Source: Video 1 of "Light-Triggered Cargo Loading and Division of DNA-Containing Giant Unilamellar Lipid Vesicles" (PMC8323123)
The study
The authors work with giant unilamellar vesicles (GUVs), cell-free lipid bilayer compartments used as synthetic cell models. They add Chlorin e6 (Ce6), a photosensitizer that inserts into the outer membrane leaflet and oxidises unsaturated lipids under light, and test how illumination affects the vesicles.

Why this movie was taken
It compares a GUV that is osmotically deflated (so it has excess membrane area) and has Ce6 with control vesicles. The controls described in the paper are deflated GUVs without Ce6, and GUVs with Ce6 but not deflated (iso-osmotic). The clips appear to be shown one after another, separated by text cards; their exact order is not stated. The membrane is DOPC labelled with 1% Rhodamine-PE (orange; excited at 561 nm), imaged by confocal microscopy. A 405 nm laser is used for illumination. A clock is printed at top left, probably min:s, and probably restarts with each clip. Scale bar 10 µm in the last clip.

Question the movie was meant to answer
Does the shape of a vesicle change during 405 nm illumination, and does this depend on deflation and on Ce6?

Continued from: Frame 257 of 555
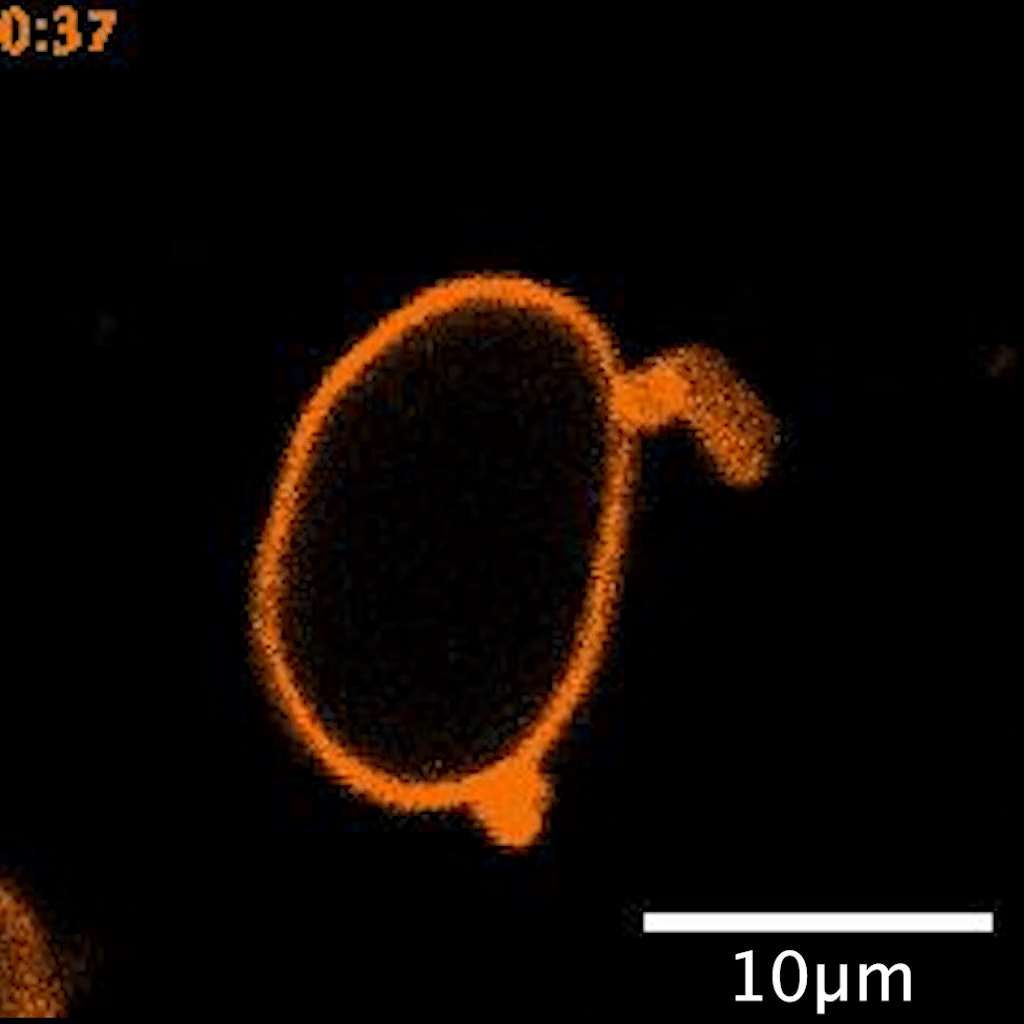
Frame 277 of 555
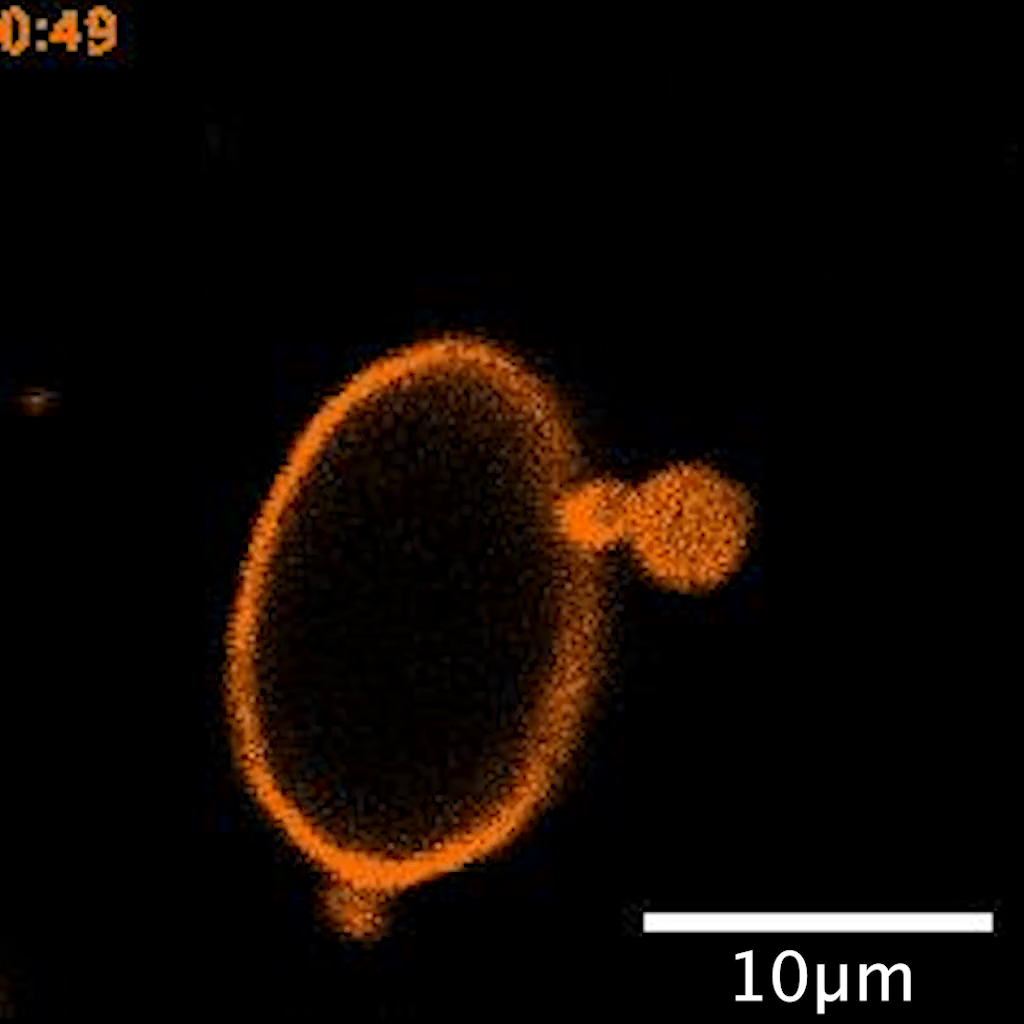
The deflated vesicle without Ce6 is still only fluctuating, with no sign of division by 49 s. The flank below the side protrusion flattens at 45 s and the opposite flank dips inward at 48 s, but the second dip is gone about a second later, and the body is again a smooth egg of about 16 by 10 µm. The slack bilayer bends in different places without building on any one bend, as expected of thermal undulations at low tension. The flank bearing the protrusion becomes hazy, so the body is probably also tilting.

I should correct my jointed-tubule reading: the outer segment is more likely a flattened, disc-like bud. It looks like a 4 by 2 µm ellipse, with a lumen at times, until 48 s, then a filled disc of about 3.7 µm. A swollen sphere cut at mid-height would show a dark lumen, so the bud has probably turned face-on. Its bead-like link, about 2 µm across, stays attached, and the polar stub moves across the pole.

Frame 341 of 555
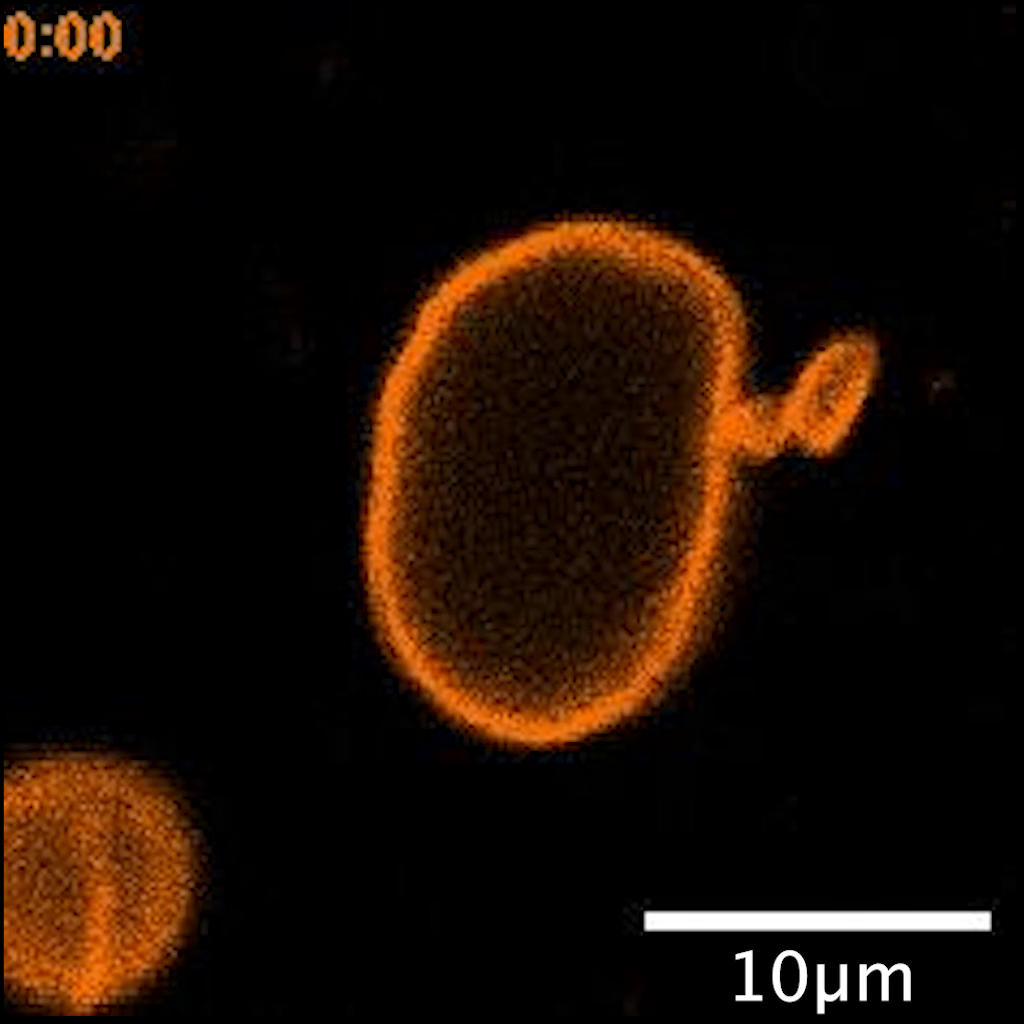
The deflated vesicle without Ce6 reaches the end of its baseline and now enters the real test: the new card says 405 nm light is on in the clip that starts here at 0:00. So far this vesicle has shown what slack DOPC does without light: it bends often and does not divide.

By 55 s, the unilluminated body had leaned and grown more angular, and at 57 s the flank below the side bud bowed inward just as the clip ended, leaving a broad pear-like outline but no neck. Inward bends of that flank therefore occur without light. At the new 0:00 the vesicle is a smooth, elongated compartment about 15 by 11 µm, shallowly indented beside the side bud. The matching bud and link make this almost certainly the same vesicle, a useful within-vesicle comparison, though the gap between clips is unknown.

The bud alternated between a disc (49 s), a narrow ellipse with a lumen (51 s) and a disc again (54–55 s), and is now an ellipse of about 4 by 2 µm, which supports a flattened bud turning edge-on. The polar stub is out of view. One starting frame cannot reveal a light response.

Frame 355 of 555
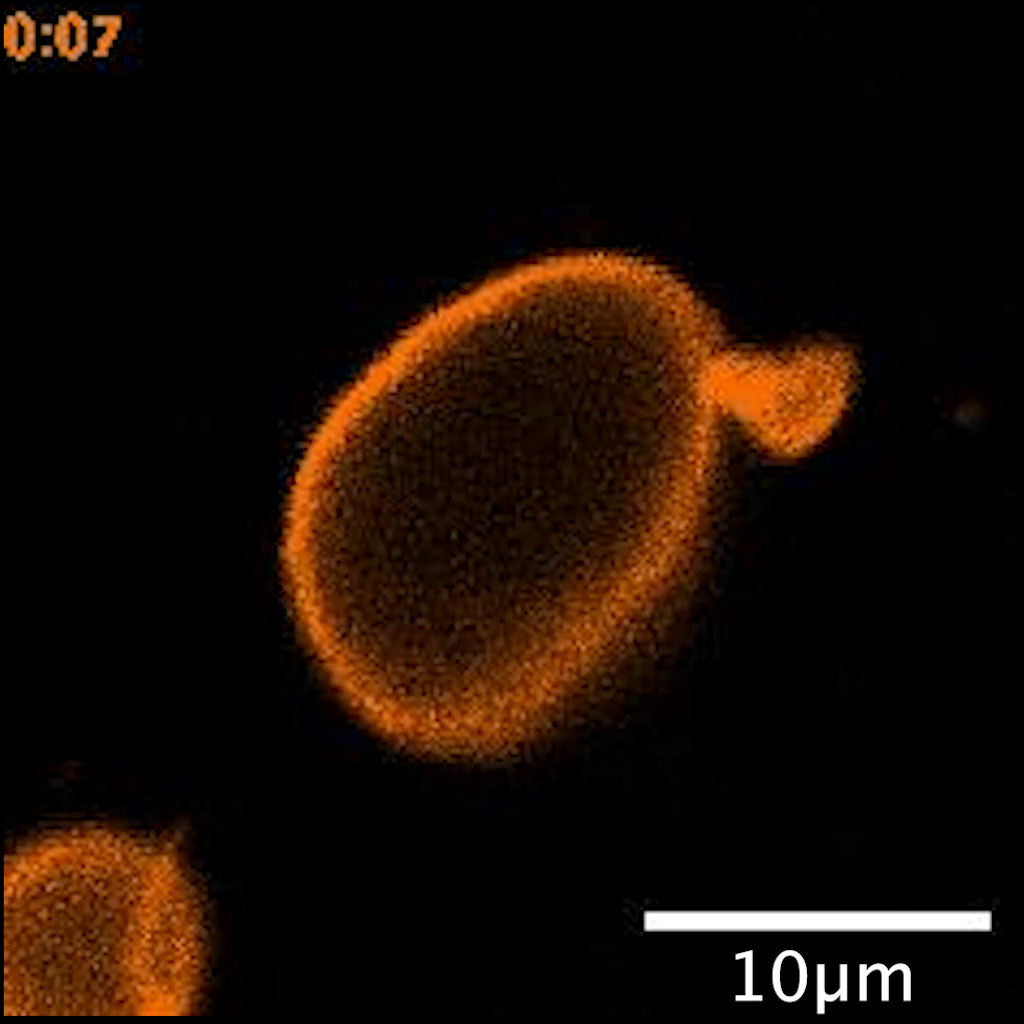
Under 405 nm light, the deflated vesicle without Ce6 behaves much as it did before illumination: its slack bilayer keeps fluctuating, but no bend builds on the last. The flank opposite the bud dips inward at 4 s and is smooth again by 6 s, like the brief dip at 48 s in the baseline. The body leans about 20° more but stays a single compartment of roughly 15 by 11 µm. Its far flank goes hazy, sharpens, then blurs again, so it is probably rocking through the optical section.

With no photosensitizer, light should produce little lipid oxidation, leaving no steady outer-leaflet expansion to hold a dip in place. Seven seconds is too early to decide, though: the Ce6-bearing vesicle's waist was still about 7 µm wide at that time.

The bud goes from narrow ellipse to filled, fan-like patch while staying attached, again probably a turn toward face-on. On the neighbour, the line across its cap extends past the rim at 3 s, so it is probably an external tube swinging over the surface.

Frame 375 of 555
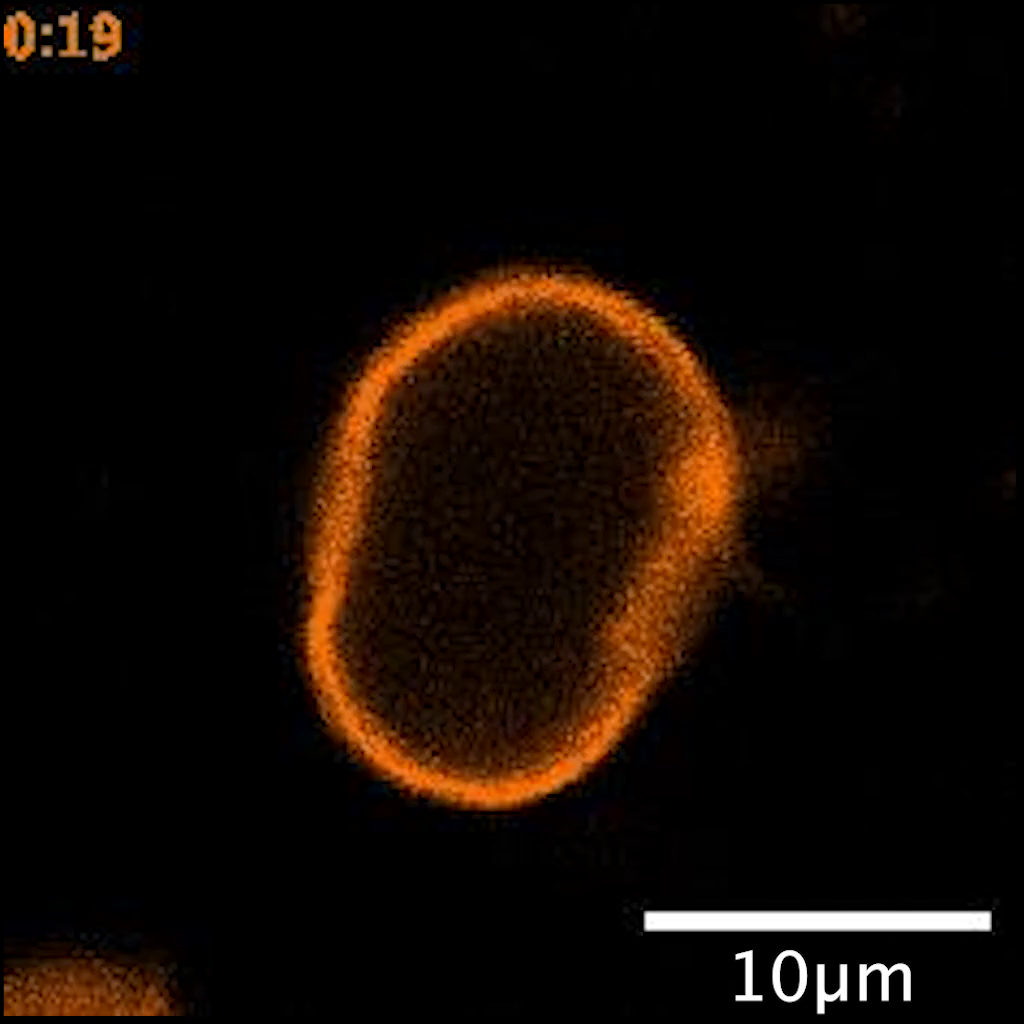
The illuminated vesicle without Ce6 is still one slack compartment at 19 s, past the 15 s at which the Ce6-bearing vesicle's waist had closed beyond resolution. If both clocks start with the light, this is the first useful comparison under light, and it favours a need for Ce6.

The bilayer is not inert, however. The flank below the bud straightens at 18 s, and by 19 s the opposite flank has a small inward kink, giving a shallow waist roughly 9–10 µm wide. A similar waist at 33 s in the unilluminated baseline reopened within seconds, so thermal bending probably explains this one too; later frames must show whether it persists. Blur on the bud-bearing flank suggests that tilt contributes.

The bud turns from disc to hollow ellipse between 12 and 13 s, again fitting a flattened shape. Its link disappears at 15 s but is back at 18 s, so that gap was probably the link leaving the section rather than scission. By 19 s the bud itself is nearly out of focus.

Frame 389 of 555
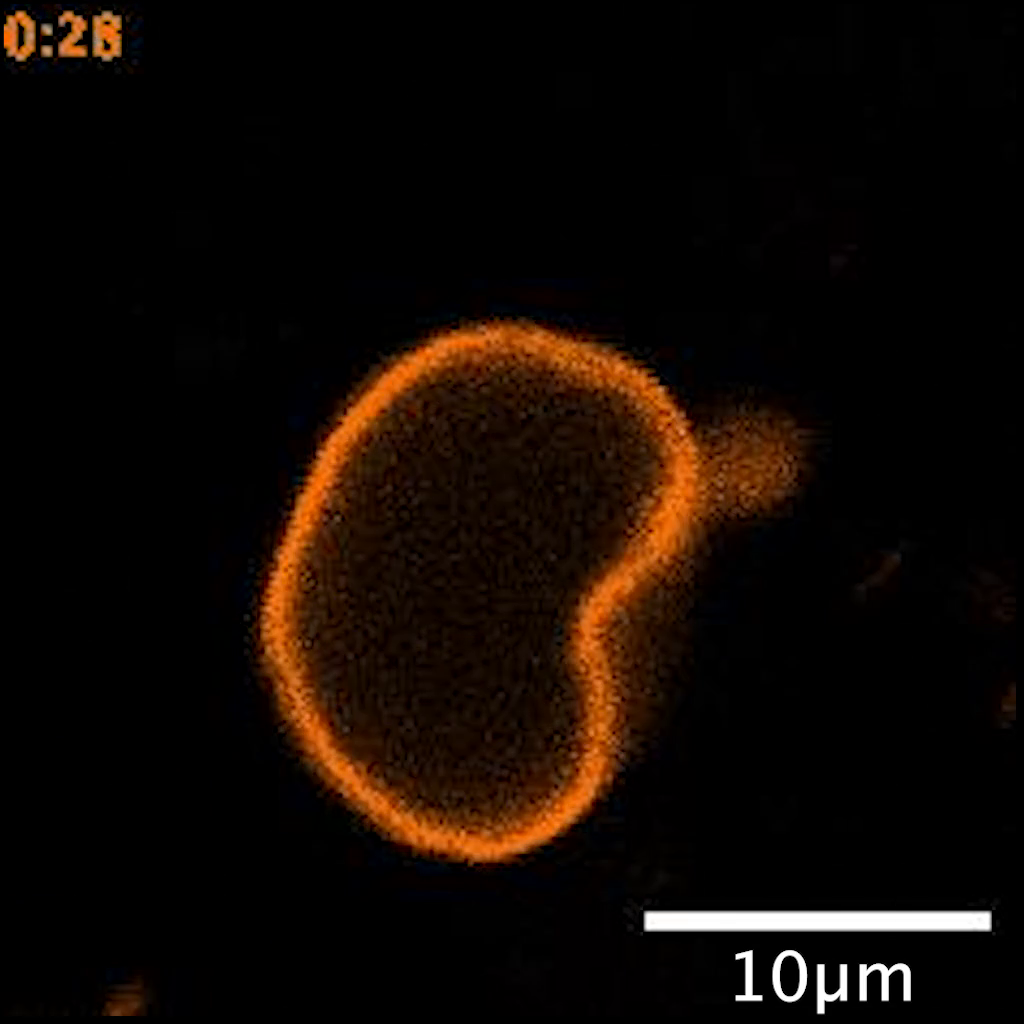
The illuminated vesicle without Ce6 makes its deepest bend so far, but as a one-sided dent, not a closing neck. The kink and shallow waist at 19 s are gone by 21 s, which supports thermal bending. The body then stays smoothly elongated until the flank below the bud, nearly straight at 27 s, folds inward by roughly 2 µm at 28 s. The opposite flank stays convex, and the lumen is still about 9 µm wide there.

Faint Rhodamine-PE haze fills the recess, so membrane above or below the section probably lies farther out, making this a local dimple rather than a furrow around the body. A slack bilayer this size, slowed by the surrounding water, should bend and relax over about a second, so a fluctuation explains the dent without oxidation. A weak light effect cannot be excluded unless it reopens.

The bud fades to a bright spot at its base, then reappears as a filled patch, consistent with swinging through focus while attached.

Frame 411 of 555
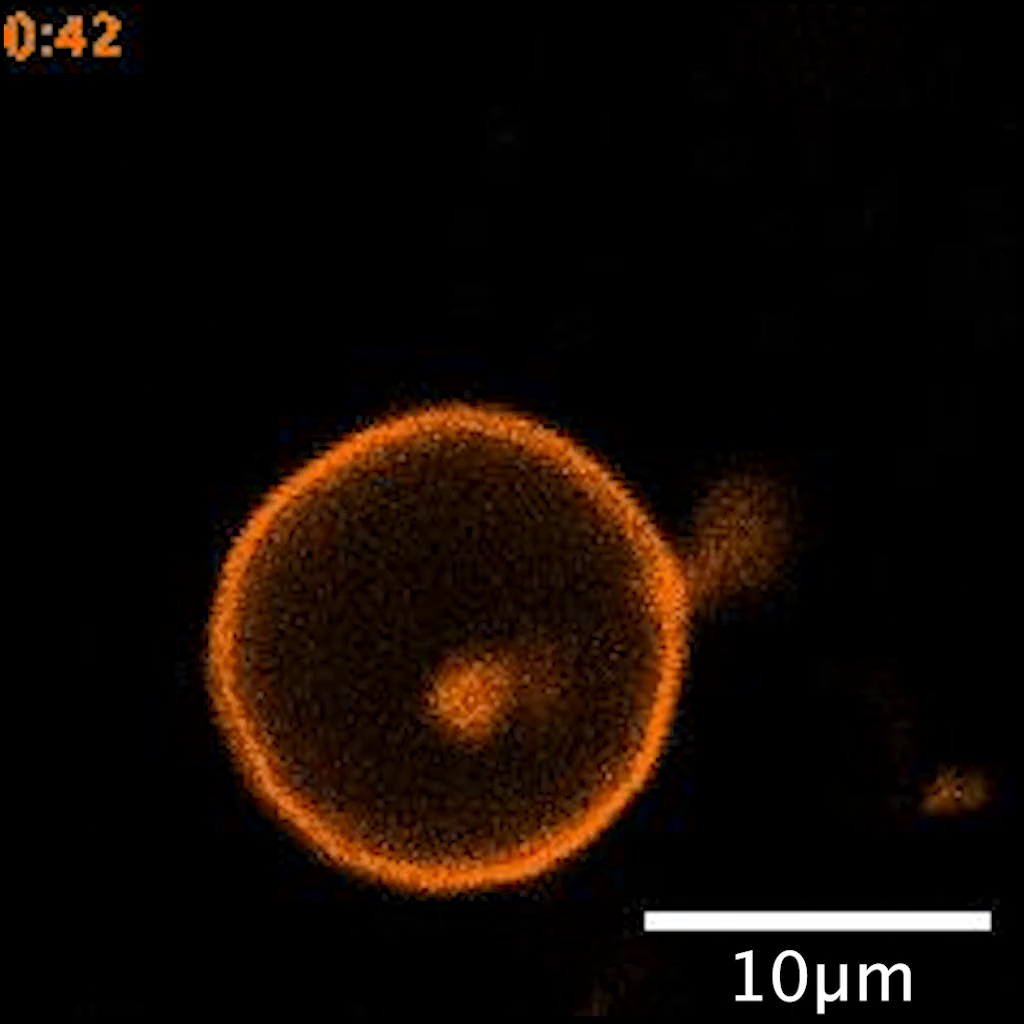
The illuminated vesicle without Ce6 has turned its dent into an inward bud, so the dent did not simply relax as I expected of a thermal fluctuation. Between 28 and 30 s the open fold gives way to a nearly round outline, with a labelled pocket about 2–3 µm long just inside the dented flank. A hint of a lumen at 33 s suggests a membrane finger enclosing outside medium. The pocket then moves deeper while a fading tail points back to the flank, so it is probably still tethered; release is not shown.

The slack bilayer has probably passed from a dimple to a cup with a closing mouth, storing spare area inside. Rotation of an open cup could mimic part of this. The inward direction opposes outer-leaflet expansion, so Ce6-type oxidation is an unlikely cause; slight leaflet asymmetry could suffice.

The body, now about 14 µm across, stays rounded through 42 s with its outer bud attached. Deflation therefore permits persistent remodelling without Ce6, but not division into two lobes here.

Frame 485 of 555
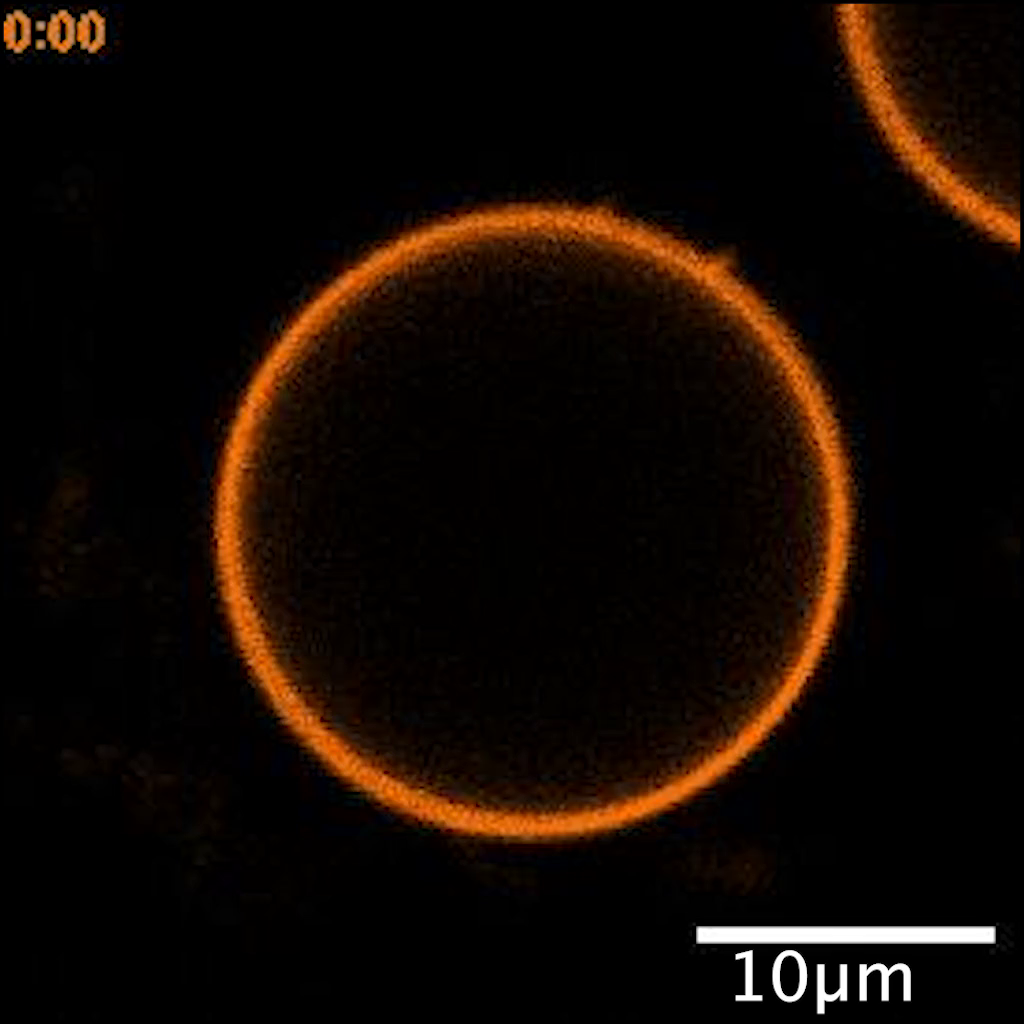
The illuminated vesicle without Ce6 stays undivided to the end of its clip at 54 s. Its inward pocket persists too, 26 s after the dent that preceded it. At 49–51 s a strand runs from it toward the bud-bearing flank, and at 54 s a tail runs to the rim farther from the bud. A lasting inward bud on a flexible tether is therefore a better reading than a passing fold. The body remains nearly round, about 14 µm across, with spare area probably held in the pocket and outer bud.

The last control reverses the test: Ce6 and 405 nm light are present, but the vesicle was not deflated. At 0:00 its bilayer outlines a smooth, nearly perfect circle about 21 µm across, as expected when enclosed water fills almost all the membrane's capacity. The deflated vesicle also looked round at times, so steadiness over the coming seconds will be better evidence of tautness. Tiny nubs on the rim may be small buds or adhering lipid.

Ce6 should still oxidise DOPC here, but a neck needs area this membrane lacks, unless oxidation itself expands the bilayer enough to slacken it. One starting frame cannot show which happens.

